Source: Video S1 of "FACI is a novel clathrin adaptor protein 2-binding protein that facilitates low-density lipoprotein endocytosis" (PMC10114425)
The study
The authors study FACI, a small protein of about 115 amino acids abundant in liver and small intestine and previously linked to plasma cholesterol in mice. They look for its binding partners, follow where it goes in cultured cells, and test whether it has a role in endocytosis and cholesterol uptake.

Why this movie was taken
It is part of the tests of where FACI sits in the plasma membrane relative to endocytic proteins. The bottom surface of a living AML12 cell (mouse hepatic line) is imaged by TIRF microscopy, which shows only fluorescence at or very near the membrane facing the glass. The cell expresses mEmerald-FACI (green, left) and mCherry-clathrin light chain (magenta, middle), a marker of clathrin-coated structures; the right panel is the merge, where overlap looks white. The two colours were taken one after the other. No drug treatment is mentioned. The clock runs from 0 to 54 s; the methods give a 2 s interval. Scale bar 10 µm.

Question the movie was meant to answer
How is FACI distributed at the bottom membrane compared with clathrin, and how do the two signals behave over time?

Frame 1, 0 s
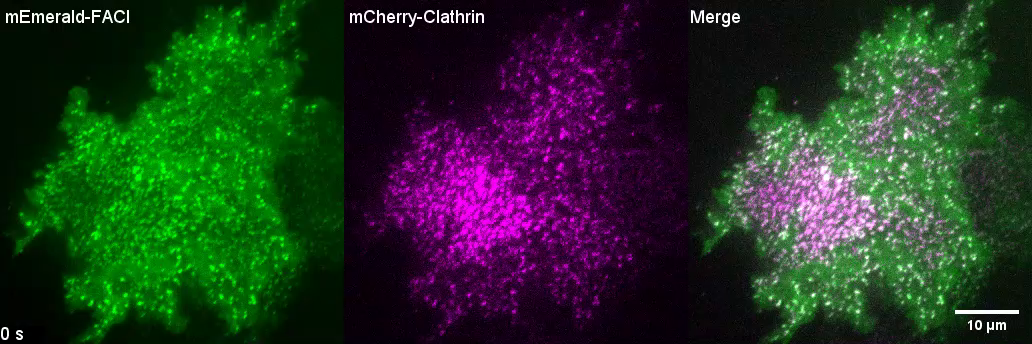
The ventral membrane of this hepatic cell is where nutrients and receptors, including the LDL receptor in hepatocytes, can be taken up through clathrin-coated pits. In other cells, AP2 binds PI(4,5)P2 and cargo at the inner leaflet and recruits clathrin triskelia. The coat then bends the membrane, and dynamin cuts the vesicle free; in Swiss 3T3 cells pits last about 1 min and flat plaques 4 to 5 min (PMC2731173). In TIRF, a coat that forms brightens a spot, and one that leaves or disassembles dims it. The movie therefore asks whether FACI shares these sites and follows their turnover.

At the start, FACI occupies the membrane in two pools: a continuous sheet reaching into the thin edge protrusions, which suggests general membrane association, and many small puncta enriched above it. Clathrin lacks that sheet and is almost entirely punctate. About 70% of FACI puncta coincide with clathrin, in the sparse periphery and in crowded areas alike, against about 10 to 15% expected from crowding, so FACI concentrates at coated structures. Clathrin is densest in one patch, and in a looser group toward the upper lobe, where FACI is not comparably enriched, so their proportions vary. The patch may hold crowded pits or plaques, perhaps with some clathrin on internal membranes just above. One frame cannot show recruitment order or internalization.

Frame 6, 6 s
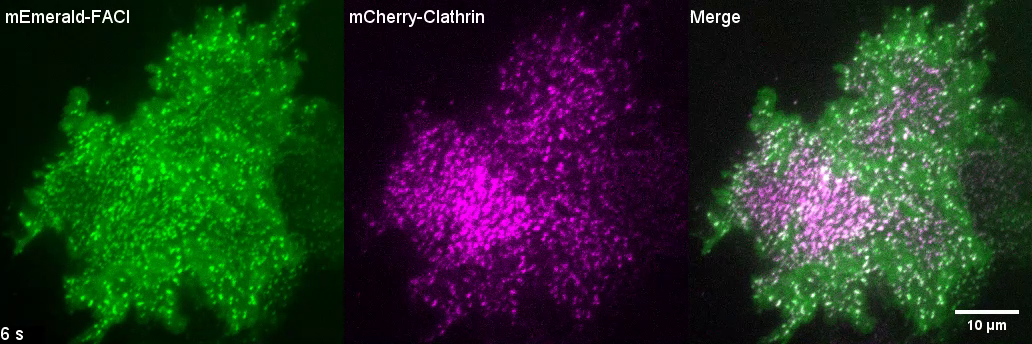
Over these 6 s the coated membrane is close to steady: most clathrin structures stay anchored where they were, and FACI stays with many of them. The same double-positive puncta, including a bright cluster at the edge of the clathrin-rich patch, persist from image to image, while the FACI sheet and cell outline hardly change. Small brightness differences do not exceed frame-to-frame flicker, so I would not call any of them assembly or departure.

This stability fits coat lifetimes in other cells, since 6 s is only a fraction of a typical pit's life. It also makes chance crossings of fast-moving vesicles an unlikely cause of the overlap, and means taking the two colours in turn should distort it little. FACI is therefore probably held at coats, by direct binding or through a partner such as an adaptor, cargo or lipid, though individual molecules could still exchange. The patch's immobility slightly favours attached pits or plaques over mobile endosomes, but does not exclude stationary Golgi-associated clathrin.

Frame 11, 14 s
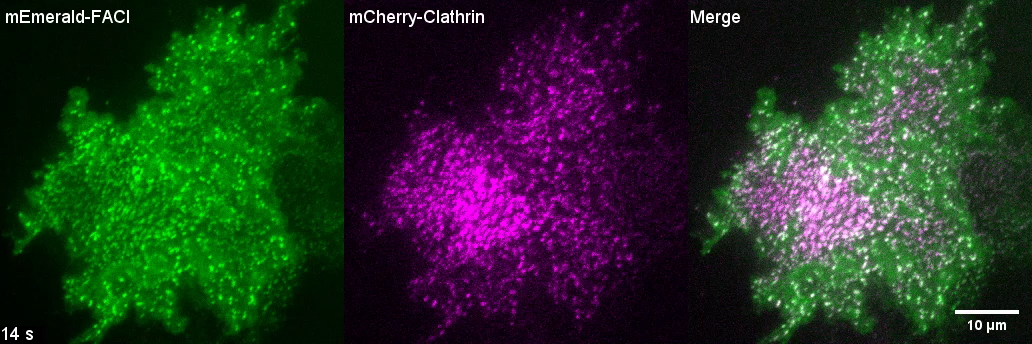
The coated membrane is close to steady state for another 8 s, and FACI remains with its clathrin partners, but slow turnover at individual sites begins to show. The bright double-positive cluster at the edge of the clathrin-rich patch and the arrangement of puncta inside the patch hold. Near the right shoulder of the cell, FACI gathers into a new small punctum that about doubles in contrast by 14 s, while clathrin there is still barely above its surroundings. In the lower right lobe, another double-positive punctum fades, FACI reaching the level of the surrounding sheet by about 14 s while some clathrin remains.

With 14 s elapsed, many other coats have outlasted the shortest, abortive pits described in other cells. They are probably maturing pits or longer-lived plaques, though the window is still too short to separate the two. The gathering of FACI before clathrin is obvious could mean that adaptors or cargo hold it at a nascent site, but clathrin may simply be below detection. The persistent FACI sheet is a possible reservoir; photobleaching recovery, not this movie, would test that. Nothing here yet demonstrates uptake.

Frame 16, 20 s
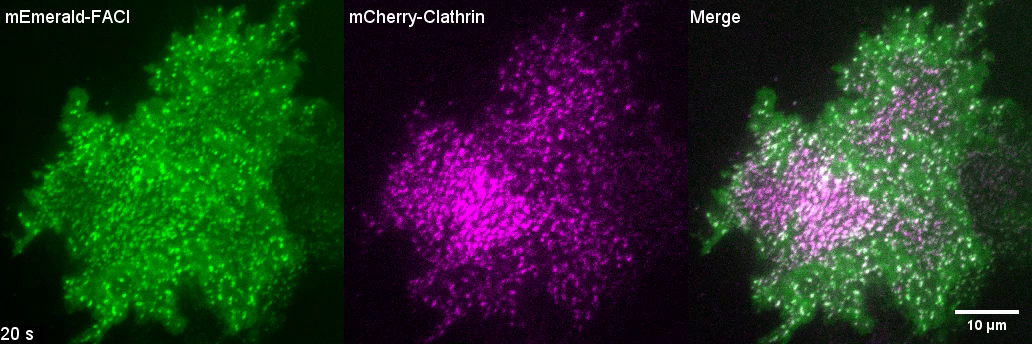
The coated membrane exchanges a few coats while most remain in place over these 6 s. The fading punctum in the lower right lobe loses nearly all its clathrin by 20 s, after its FACI, which fits either a coat leaving the surface or one disassembling. Near the concave margin above the patch, a new punctum is building: FACI keeps rising, and clathrin begins to accumulate at the same point, so the two proteins assemble at one site with FACI the more obvious at first. The double-positive cluster at the patch edge is unchanged. All puncta, in both proteins and throughout, are slightly elongated along one diagonal, so this is probably optical and not evidence of tubules or directed vesicle movement.

Within the patch, FACI also forms fine, closely spaced puncta that match those of clathrin, although clathrin dominates there. FACI is therefore present at many of these coats in a lower ratio to clathrin than at the periphery, rather than excluded. Differences in adaptor, cargo or coat age could explain that. Persistence to 20 s at most sites fits slower pits or plaques but still does not distinguish them.

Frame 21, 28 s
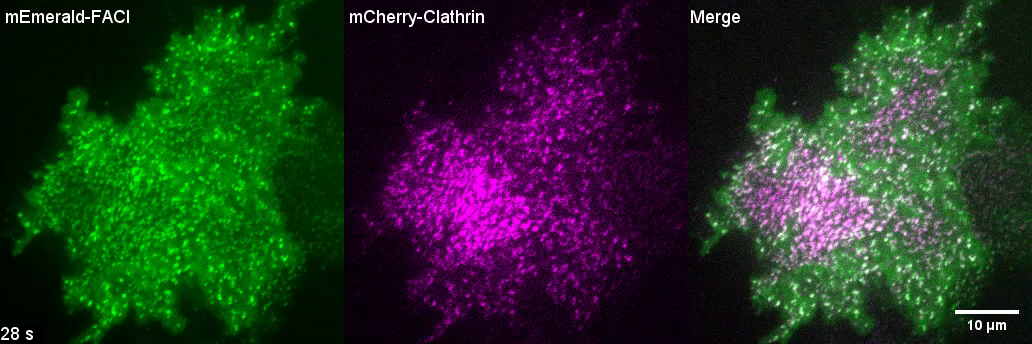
The coated membrane loses individual coats between 20 and 28 s, and FACI disappears with them. On the less crowded membrane between the patch and the right margin, one double-positive punctum vanishes: its FACI falls to the level of the sheet by about 24 s and its clathrin by 28 s. A second, nearer the patch, loses most of its clathrin over the same 8 s after its FACI had begun to fade. Such paired losses are what vesicle departure or coat disassembly would give, and TIRF alone does not separate them. Most puncta, including the bright cluster at the patch edge and the row along its lower border, stay, and clathrin's overall level does not fall, so this is local turnover rather than general uncoating or bleaching.

Structures that last 28 s have outlived many abortive pits described in other cells, yet productive pits often take longer, so plaques are not required. An adjoining dim area, probably a neighbouring cell with lower expression, also carries faint FACI and clathrin puncta. If so, FACI's punctate pattern is less likely to arise only from high expression, though its signal is too weak to judge overlap spot by spot in one image.

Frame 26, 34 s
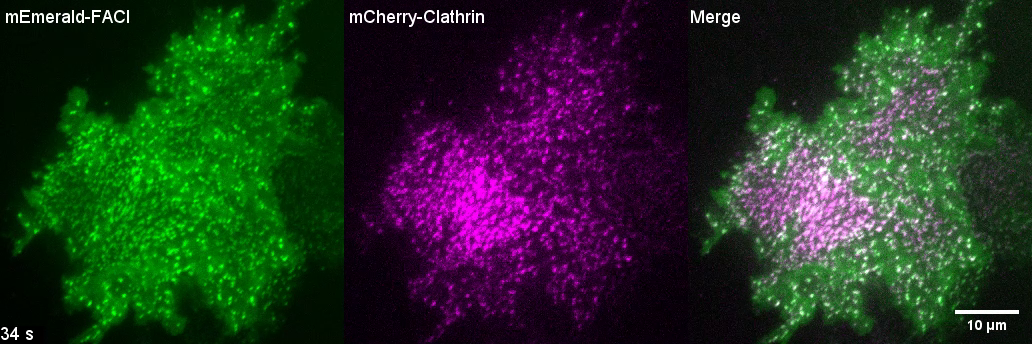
FACI and clathrin both change at single sites between 28 and 34 s, while the wider coated membrane stays near steady state. Between the patch and the right margin, a double-positive punctum that had been steady since the start begins to go: FACI drops to about half within 2 s and is almost gone by 34 s, and clathrin falls by more than half. The opposite happens at the right shoulder, where FACI had been gathering: clathrin now rises about threefold at the same point within a few seconds. FACI was therefore conspicuous there well before clathrin, which fits a cargo or adaptor-bound protein collecting at an early site, although weak clathrin could have been present earlier unseen.

The elongated clathrin clump in the core of the patch and many surrounding puncta keep their arrangement, and clathrin's overall brightness varies by only a few percent without a downward trend. The FACI sheet has dimmed by about 4%, probably from bleaching. The long-lived core clump could be a plaque, a group of unresolved pits, or clathrin on a stationary internal membrane; clathrin light chain alone cannot distinguish these.

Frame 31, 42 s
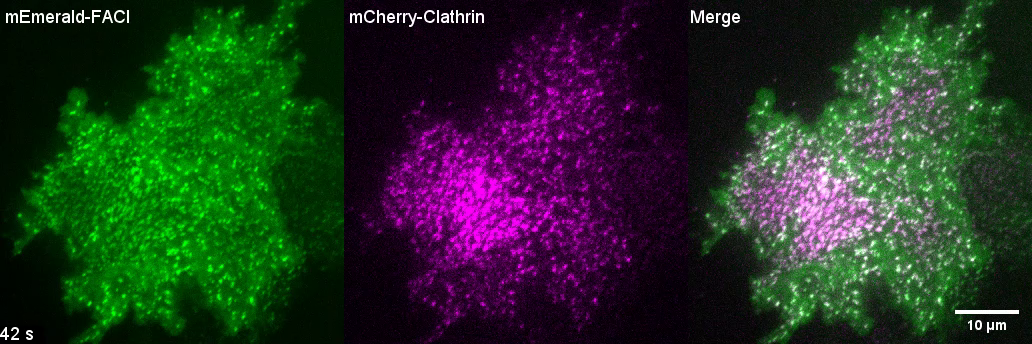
A coated structure builds up between 34 and 42 s with FACI and clathrin rising together. Between the patch and the right margin, beside an existing double-positive punctum, both proteins climb several-fold at the same point within about 8 s, with no lead I can resolve, and form an elongated bright structure. This could be a new coat assembling next to an old one, or a neighbour spreading into the site. Nearby, the punctum that began to fade at about 30 s loses the last of its clathrin by 40 s, leaving neither protein. Most other puncta, including the bright double-positive cluster at the patch edge, persist.

The patch and the looser clathrin-rich, FACI-poor group toward the upper lobe keep their character through this turnover. The FACI-to-clathrin ratio therefore seems to be a lasting property of these regions, while individual coats come and go. Adaptor, cargo or lipid differences could set it, as could clathrin on internal membranes just above the surface. I cannot tell whether FACI-poor sites are a distinct class or a different stage.

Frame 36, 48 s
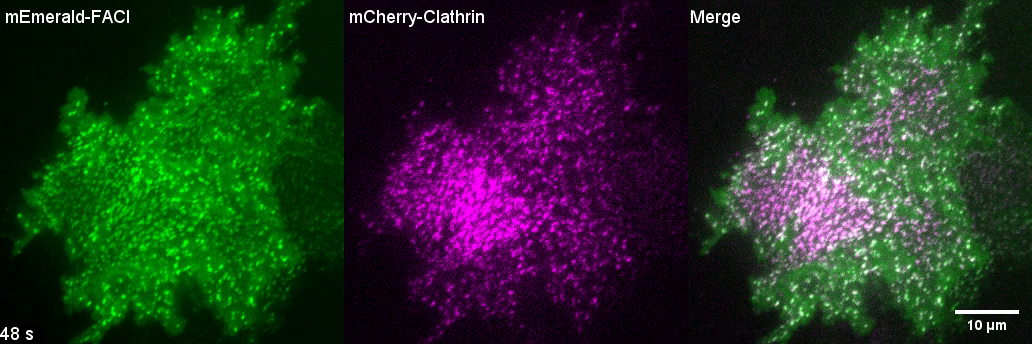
Local turnover continues between 42 and 48 s on a membrane whose overall organization is steady. FACI keeps gathering at a young punctum near the right margin, while clathrin there is only beginning to rise, another site where FACI is conspicuous first. Toward the lower margin, a double-positive punctum that had faded slowly loses most of its remaining clathrin, its FACI having already reached the level of the sheet. The structure that brightened over the previous interval keeps both proteins. The clathrin clump in the patch core, the looser group toward the upper lobe and the puncta along the patch's lower border persist.

In the patch, a pit that leaves could be replaced by an unresolved neighbour, so only its overall pattern is securely long-lived. Isolated puncta near the cell margin, most of which hold their places, are better evidence of stable coats. Steady FACI at them, and joint loss of FACI and clathrin at the few that go, fit retention by the coat or its adaptors, probably with exchange of individual molecules. With no labelled cargo, this does not show cholesterol uptake.

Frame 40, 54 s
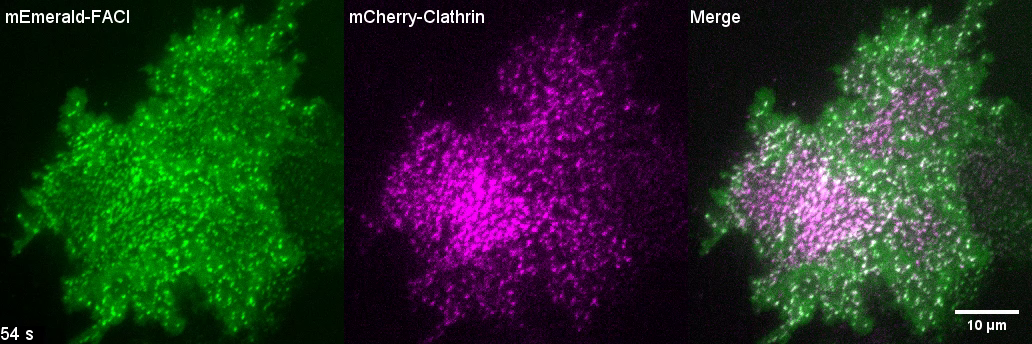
The coated membrane ends the 54 s in a steady state maintained by slow turnover: most coats remain, and a minority have been lost or gained. About 85% of clathrin and FACI puncta outside the patch keep at least half their starting contrast, about 15% of the final puncta are new or much brighter, and the two proteins change together at the same sites. The structure that brightened at about 40 s is still gaining clathrin. The patch core and the FACI-poor group toward the upper lobe remain, and the FACI sheet, about 5% dimmer probably from bleaching, still reaches into the edge protrusions.

FACI therefore behaves as a membrane-associated protein with a local pool at clathrin structures, which it usually joins and leaves with clathrin to within a few seconds. The overlap far exceeds chance even in the patch. Retention by AP2 is likely: in companion movies of other cells, FACI lacking its DxxxLI motif still forms the sheet but barely marks AP2 puncta, and such acidic dileucine motifs bind AP2 (PMC3655264). Whether lost coats were cut free or disassembled, how many stable ones are plaques, and a role in uptake remain open.

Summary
FACI occupies the ventral membrane of this hepatic cell in two pools: a continuous sheet extending into thin edge protrusions, and puncta, about 70% of them shared with clathrin. Clathrin lacks that sheet and sits mainly in coated structures, which in other cells gather cargo, bend the membrane and release vesicles after dynamin-driven scission. Clathrin dominates one crowded patch and a looser group toward the upper lobe, where FACI is present in a lower ratio.

From 0 to 54 s the overall organization is steady, but individual coats turn over slowly. Most puncta, the patch and the cell outline hold their places, while a minority of sites lose or gain FACI and clathrin together: paired losses at about 20 to 28 s and 30 to 40 s, and a joint gain at about 34 to 42 s. At a few new sites FACI is conspicuous seconds before clathrin. Clathrin's overall level shows no lasting decline; the FACI sheet dims by about 5%, probably from bleaching. FACI is probably held at coats by AP2, with the sheet as a possible reservoir. Internalization was not demonstrated.

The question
FACI covers the bottom membrane and is enriched in puncta, most of which coincide with clathrin; clathrin is almost wholly punctate. The overlap is partial and its proportions vary, but it far exceeds chance both at the sparse margins and in the crowded patch. The movie answers the distribution question clearly.

It answers much of the behaviour question. Both signals persist at most sites for 54 s; where one changes, the other usually changes the same way, typically within a few seconds. The 2 s interval, the sequential colours and noisier clathrin leave no general order of arrival established, although FACI appears first at some sites. A paired loss could be scission or disassembly. The movie does not test direct binding or cholesterol uptake.

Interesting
First, the FACI-to-clathrin ratio differs by region and keeps that pattern even as coats turn over. FACI-poor sites could have different adaptors or cargo, or include internal clathrin just above the membrane. I am confident of the pattern, less of its cause. Endogenously tagged FACI imaged with AP2 and a Golgi or endosomal marker would separate these.

Second, FACI and clathrin come and go together at single sites, yet many coats, including isolated marginal ones, outlast 54 s. In Swiss 3T3 cells pits last about 1 min and plaques 4 to 5 min (PMC2731173), so these could be slow pits or plaques, or FACI expression could slow turnover. Confidence is good for joint change, low for the class of coat. Longer imaging with dynamin and a pH-sensitive cargo, and cells without tagged FACI, would test this.

Third, the two pools seem separable. In companion movies FACI without its DxxxLI motif spreads over the membrane but hardly marks AP2 puncta, whereas FACI without YxxL still marks them, so punctate enrichment probably depends on dileucine-type binding to AP2 and not on membrane association alone. The dim adjoining area, probably a low-expressing neighbour, also shows matching FACI and clathrin patterns when its images are averaged, so high expression may not be required. Confidence is moderate; matched expression levels of wild-type and mutant FACI would test it.

